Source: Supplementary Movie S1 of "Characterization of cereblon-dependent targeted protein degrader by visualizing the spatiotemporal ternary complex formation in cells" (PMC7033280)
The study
The authors test whether the Fluoppi reporter system can show, in cells, where and when degrader molecules bring a target protein together with the E3 ligase component cereblon (CRBN). One protein carries the fluorescent tag Azami-Green (AG), the other an Ash assembly tag; the system is designed so that AG fluorescence is spread evenly without interaction and gathers into bright foci when the two proteins are brought together.

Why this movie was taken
It is the solvent-only (0.05% DMSO) movie of a live-imaging set whose other movies use the BRD4 degrader ARV-825. Human 293A cells were transiently cotransfected with CRBN-AG and BRD4-Ash. Green is AG (on CRBN); blue is Hoechst 33342 (DNA). Single merged panel, ×60 water objective, one image every 45 s for 1 h; the printed clock is in minutes. The first image was taken about 80 s after DMSO was added. Scale bar 20 µm.

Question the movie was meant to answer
How is the AG signal distributed in cells given solvent only, and does it change over the hour?

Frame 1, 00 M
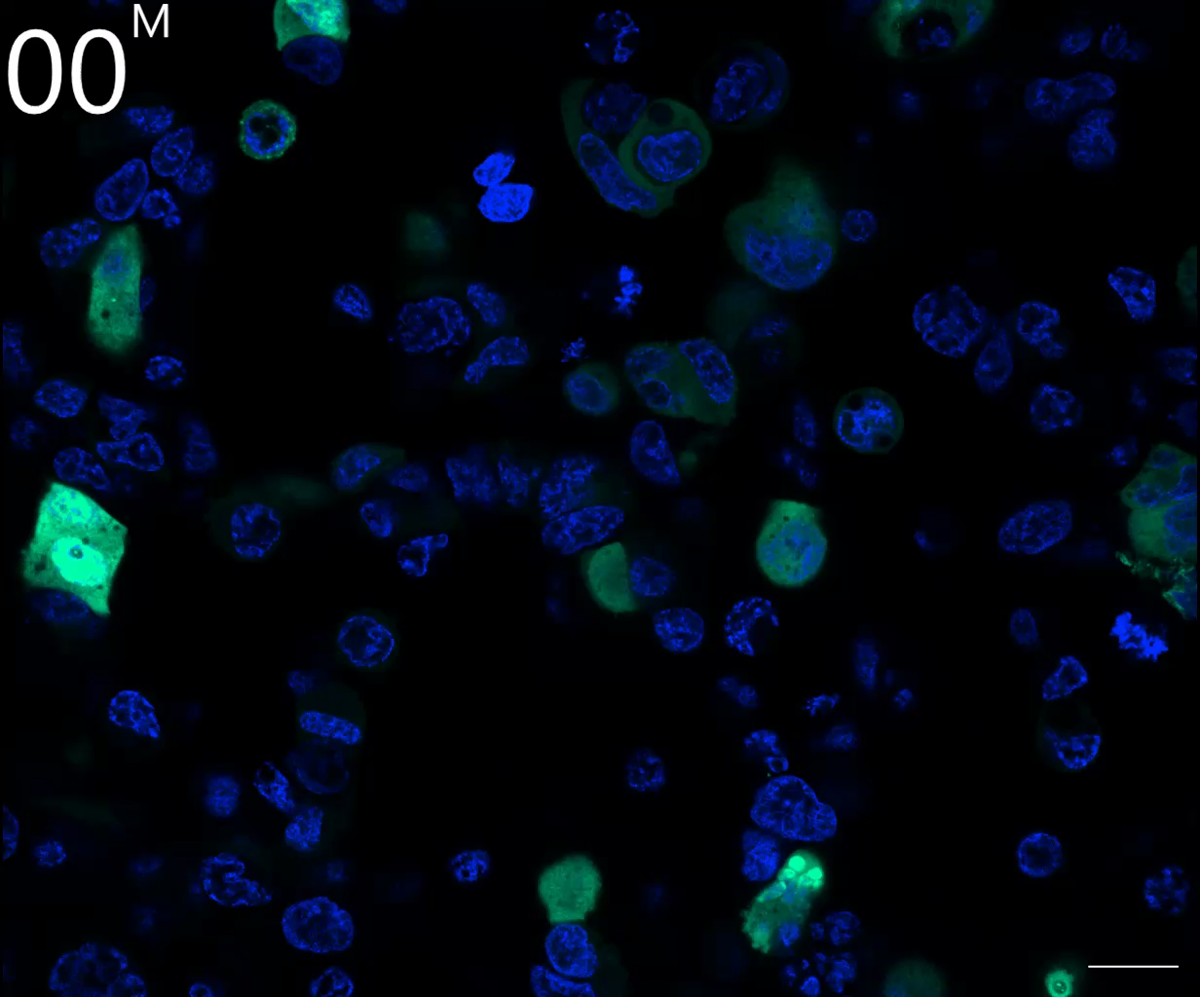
The cells carry both halves of a proximity reporter, and without a degrader to join them most of the CRBN-AG is dispersed. CRBN is the substrate receptor of the CRL4 ubiquitin ligase. BRD4 binds acetylated chromatin and is not a normal CRBN substrate. ARV-825 grips both proteins, placing BRD4 where it can be ubiquitinated and sent to the proteasome. Because AG forms tetramers and Ash self-assembles, many such bridges should crosslink the two into foci. DMSO supplies no bridge, so this movie tests whether foci arise from overexpression, spontaneous affinity or imaging alone.

About 80 s after DMSO, AG fills the cytoplasm smoothly in most expressing cells and also reaches nuclei. In the brightest cell it is even stronger over one nucleus, sparing a small spot that is probably a nucleolus; dark cytoplasmic holes are probably vacuoles or other organelles that exclude it. Many nuclei belong to cells with no detectable AG, and expression varies widely, as expected of transient transfection. BRD4-Ash is unseen, so coexpression must be assumed.

The baseline is not perfectly smooth: the elongated cell has a tiny cytoplasmic dot, and a few irregular or rounded cells hold bright clumps, perhaps from stress or overexpression. Whether these multiply is the test.

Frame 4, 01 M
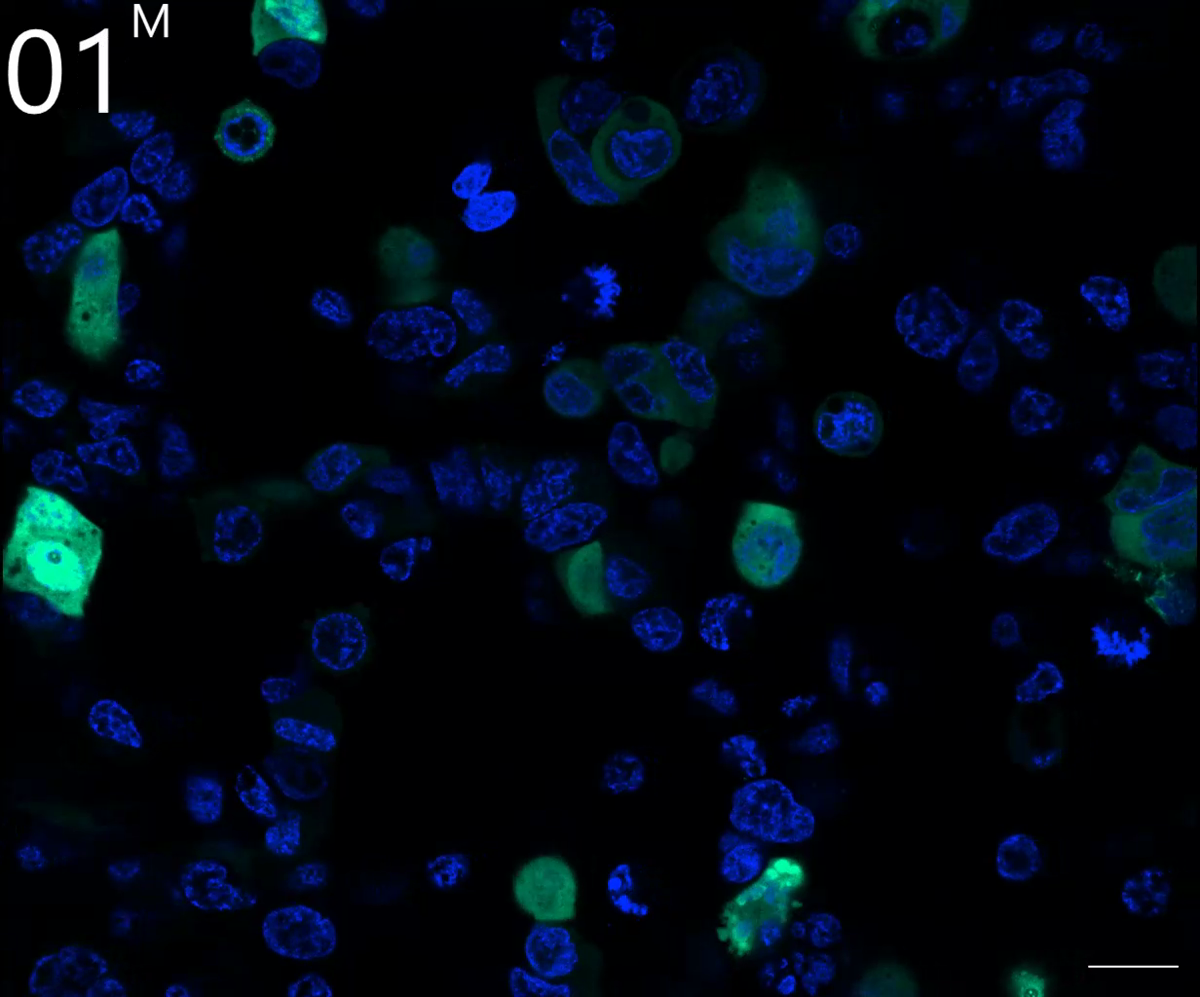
CRBN-AG stays dispersed over this first minute: as expected with no degrader to bridge it to BRD4, no expressing cell shows a new crop of foci. The brightest cell keeps its smooth cytoplasmic pool, its stronger nuclear pool and the small AG-poor spot inside the nucleus.

The lone dot in the elongated cell is no longer visible, while that cell's diffuse AG is unchanged. It may have moved or dissolved, but the whole field has shifted and the optical section now cuts many nuclei at another level, so it may simply have left the plane. The same shift probably explains the fuller outlines of two dim AG cells, since new synthesis and chromophore maturation would take longer than a minute.

The clumps in the irregular cell and the peripheral specks in a small rounded cell persist. Having been there from the start, they are more likely stress or overexpression aggregates than an interaction induced during imaging.

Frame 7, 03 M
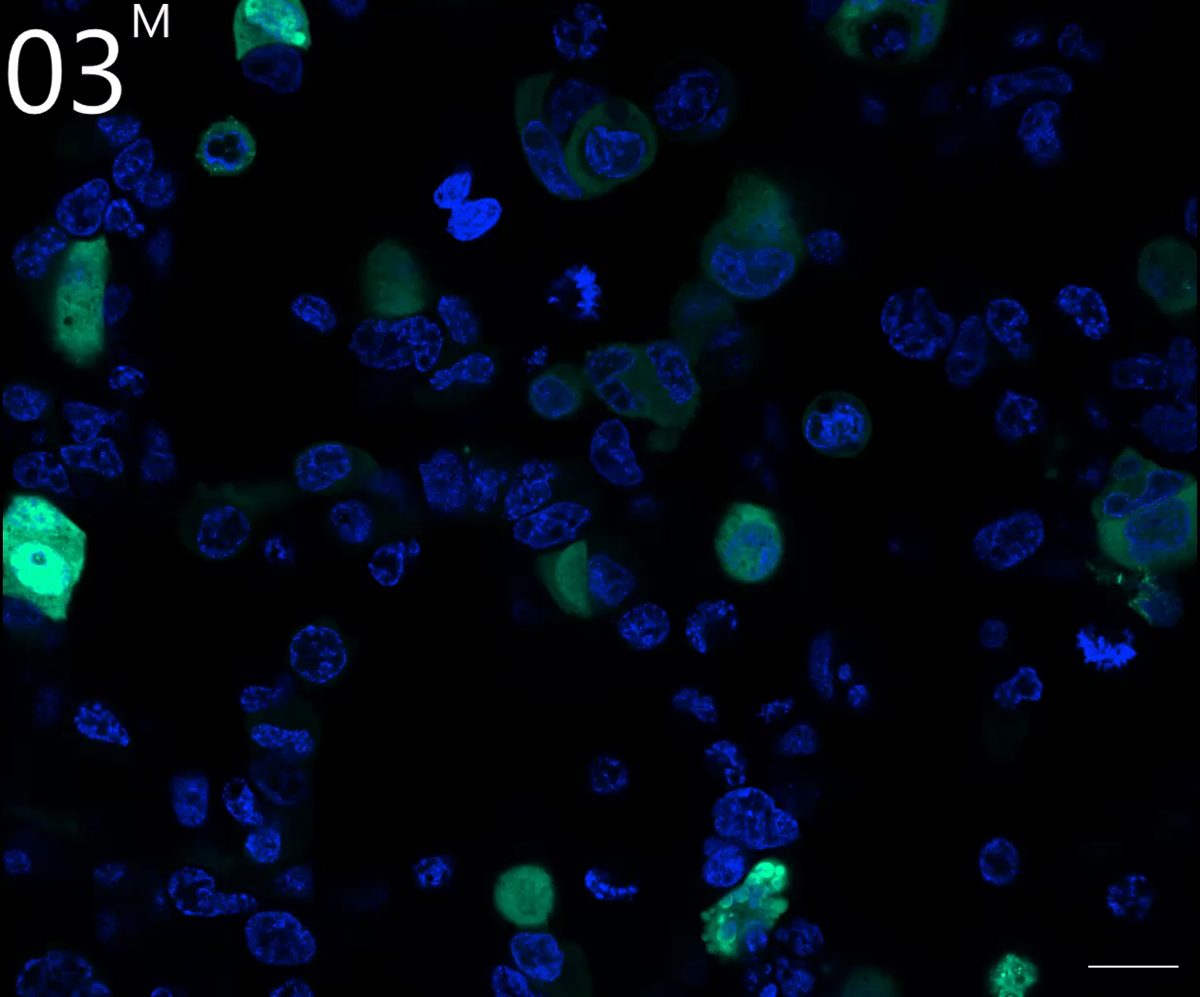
CRBN-AG remains a freely dispersed protein in most expressing cells: the elongated cell and the brightest cell keep smooth cytoplasm, and the latter still has its strong nuclear pool and AG-poor spot. Nearly three minutes without a degrader have produced no general move into foci. The elongated cell's dot has not come back.

Clumped AG is still confined to the same minority of cells. The irregular cell now shows rounder bright lobes around AG-free spaces, perhaps blebs and vacuoles in a stressed or dying cell, but the focal plane is still drifting (a dim neighbour's nucleus is fading as another nucleus appears elsewhere), so a different slice could explain this. Drift also brings more of the clumped cells at the field edges into view, so their fuller appearance is not evidence of new foci.

Two AG-negative cells keep condensed, unseparated chromosomes, apparently in mitosis before anaphase; whether they divide will help show how well cells tolerate the imaging.

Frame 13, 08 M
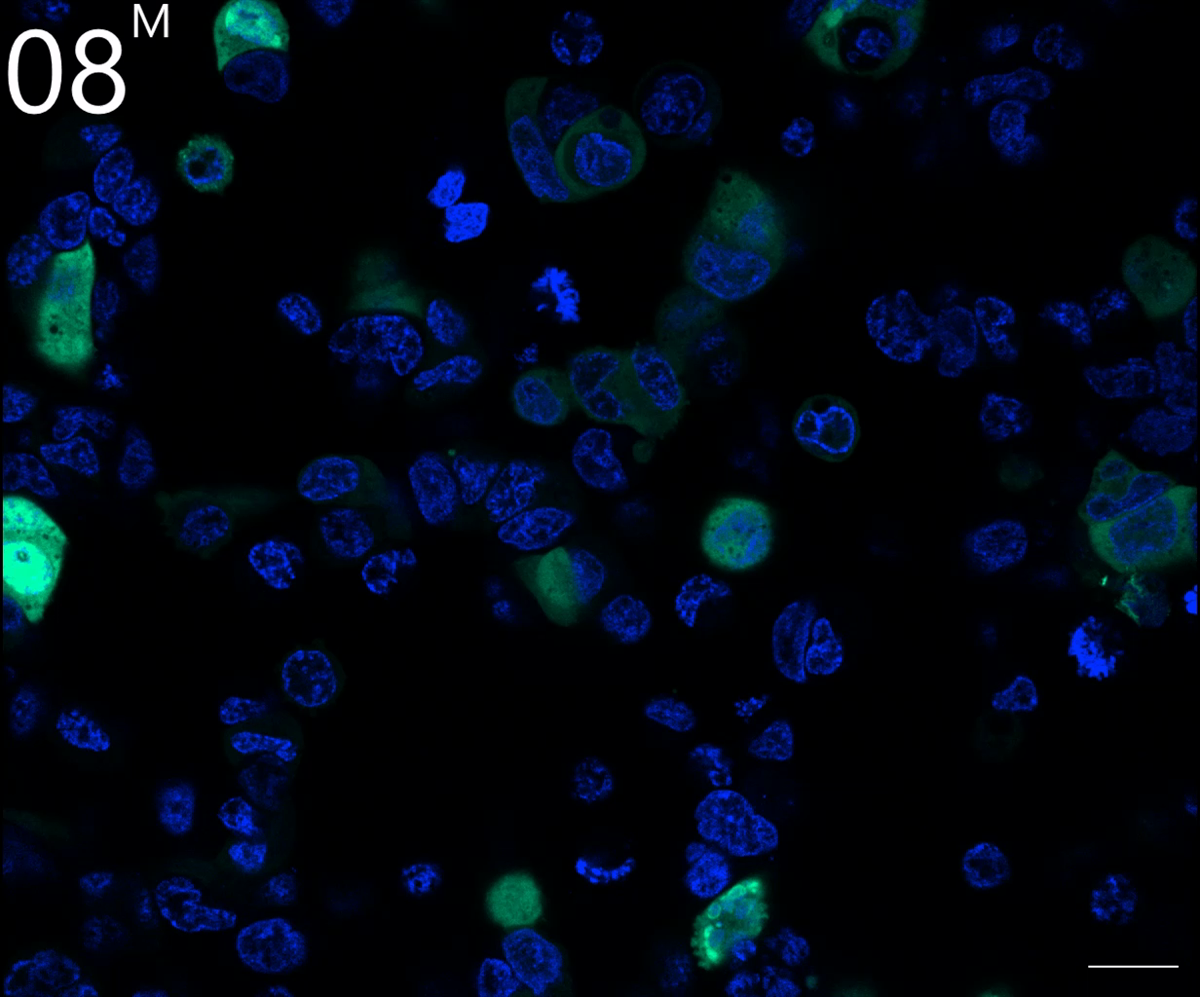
CRBN-AG is still mostly dispersed at eight minutes, so expressing it alongside BRD4-Ash, with repeated illumination, has not driven a general assembly. The elongated cell and the round, moderately bright cell keep smooth AG over both cytoplasm and nucleus. The round cell's small dark pits, present from the start, stand out more clearly; they are probably organelles that exclude the protein, the opposite of foci.

The irregular cell changes most: its rounded lobes give way to a more compact body with clumps along a scalloped edge. A stressed cell could be pulling in blebs, but focal drift could also swap one slice for another. That drift is real: small separate nuclear profiles in an AG-negative cell become one larger nucleus within a minute or two, too fast for growth.

Both mitotic cells still hold unseparated chromosomes. Because human cells commonly spend tens of minutes reaching anaphase, five more minutes do not indicate arrest.

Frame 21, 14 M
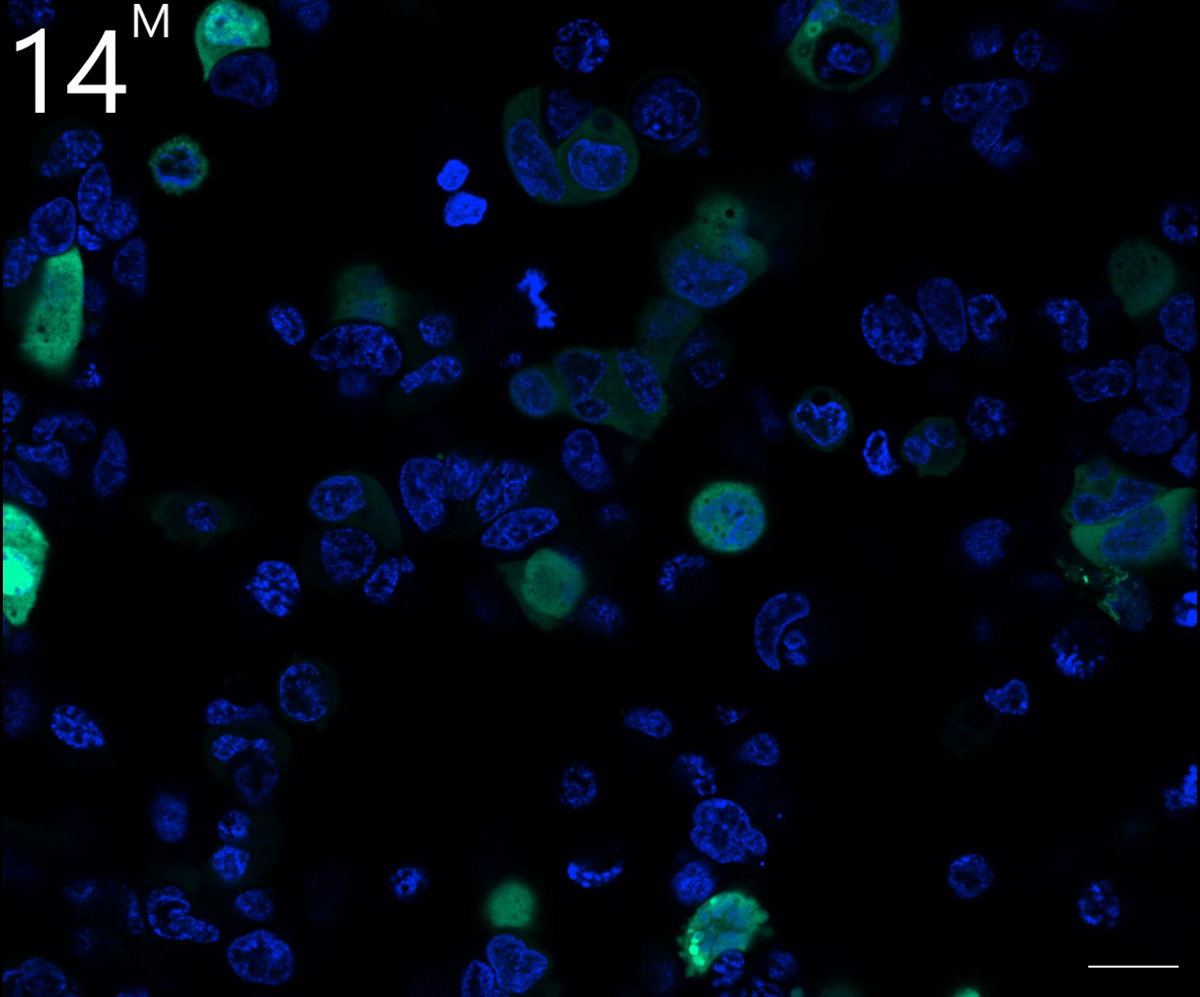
Without a degrader, CRBN-AG has still not been drawn into assemblies by 14 minutes. The elongated and round cells keep an evenly dispersed pool, interrupted only by small AG-poor pits. A dim AG cell and a neighbouring condensed nucleus appear abruptly around 11 minutes. They were probably loose cells drifting into the optical plane, since new expression would build up gradually.

Bright clumps stay within cells that already had them. The irregular cell now gathers round AG globules along one edge of its ragged outline, and AG-rich specks scatter around a faint nucleus at the right margin. Both fit a damaged cell and its debris better than a regulated CRBN–BRD4 interaction, though focus also affects how many show.

In the central mitotic cell, the chromosomes go from a ragged cluster to a narrower, kinked bar over several minutes. They may be aligning into a metaphase plate seen edge-on, although a tilted plane could mimic this. The other mitotic cell's chromatin fades as it leaves focus; neither shows clear anaphase.

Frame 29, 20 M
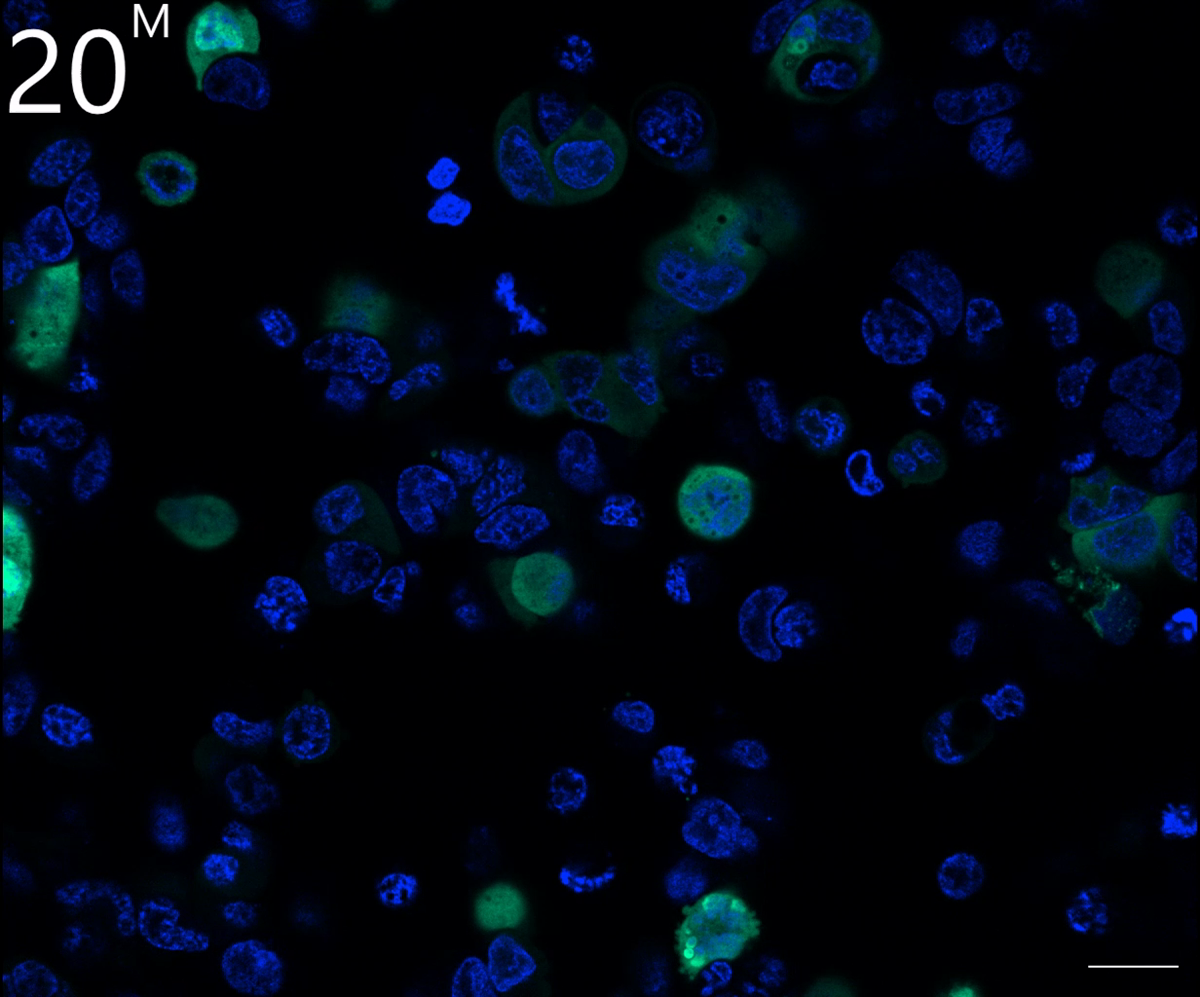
CRBN-AG still behaves as a free, soluble protein at 20 minutes: with no degrader to bridge it to BRD4-Ash, no evenly filled cell has developed foci. The round cell keeps smooth AG broken only by organelle-sized dark pits, and a newly prominent oval cell is also evenly filled. That oval sharpened over about three minutes from a dim halo around a nucleus, so it probably entered the focal plane. A small, faint AG cell near the round one vanished and returned within a few minutes, which also fits movement through focus rather than lost and regained expression.

The small rounded cell now has a smoother AG rim. Its earlier peripheral specks may therefore have been surface folds or blebs cut at another level, rather than the stable aggregates I proposed. Clumps persist in the irregular cell and in the debris-like material at the right margin, without appearing in neighbours.

The central mitotic cell's chromosome bar has tilted and stays kinked and unseparated, still without anaphase.

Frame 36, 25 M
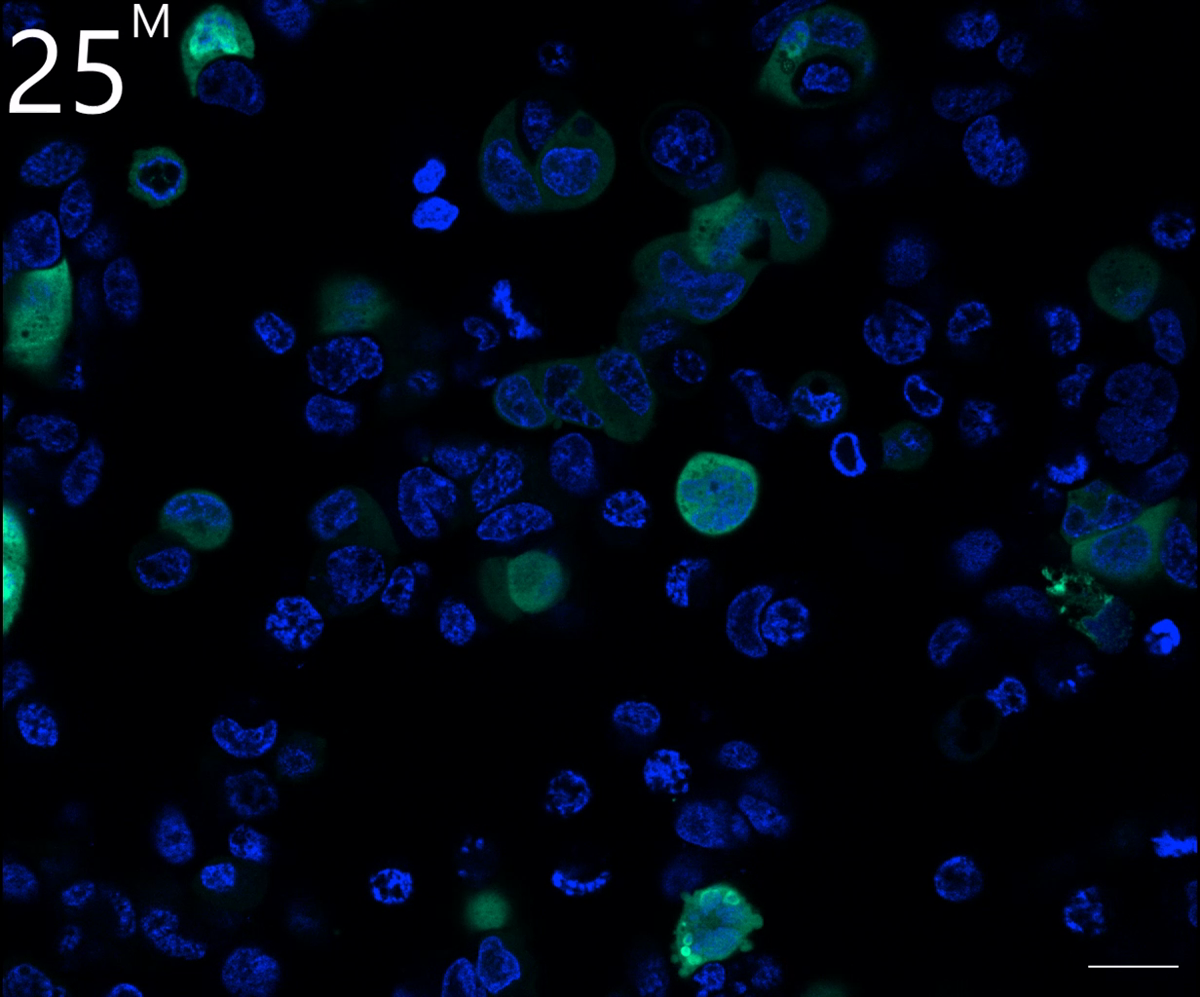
CRBN-AG is still unassembled at 25 minutes: with no ligand joining it to BRD4-Ash, even strongly expressing cells keep a dispersed pool. The round cell shows a broader profile and a clearer nucleus while its AG stays smooth. The oval cell now reveals a nucleus beside another that has just appeared, and a dim halo in the central cluster resolves into a nucleated, evenly filled AG cell. These are probably deeper or shallower slices of existing cells.

The AG clumps beside the faint nucleus at the right margin brighten and thicken after about 23 minutes, but the smooth cells touching them form none. Drift or continuing breakdown could explain this. Some globules in the irregular cell look hollow, suggesting AG around vesicles or vacuoles rather than solid foci, while its scalloped edge suggests persistent blebbing.

The central mitotic cell's chromosomes remain a kinked, unseparated bar. Another condensed cluster, at the lower right edge, narrows toward a bar, perhaps by aligning or tilting.

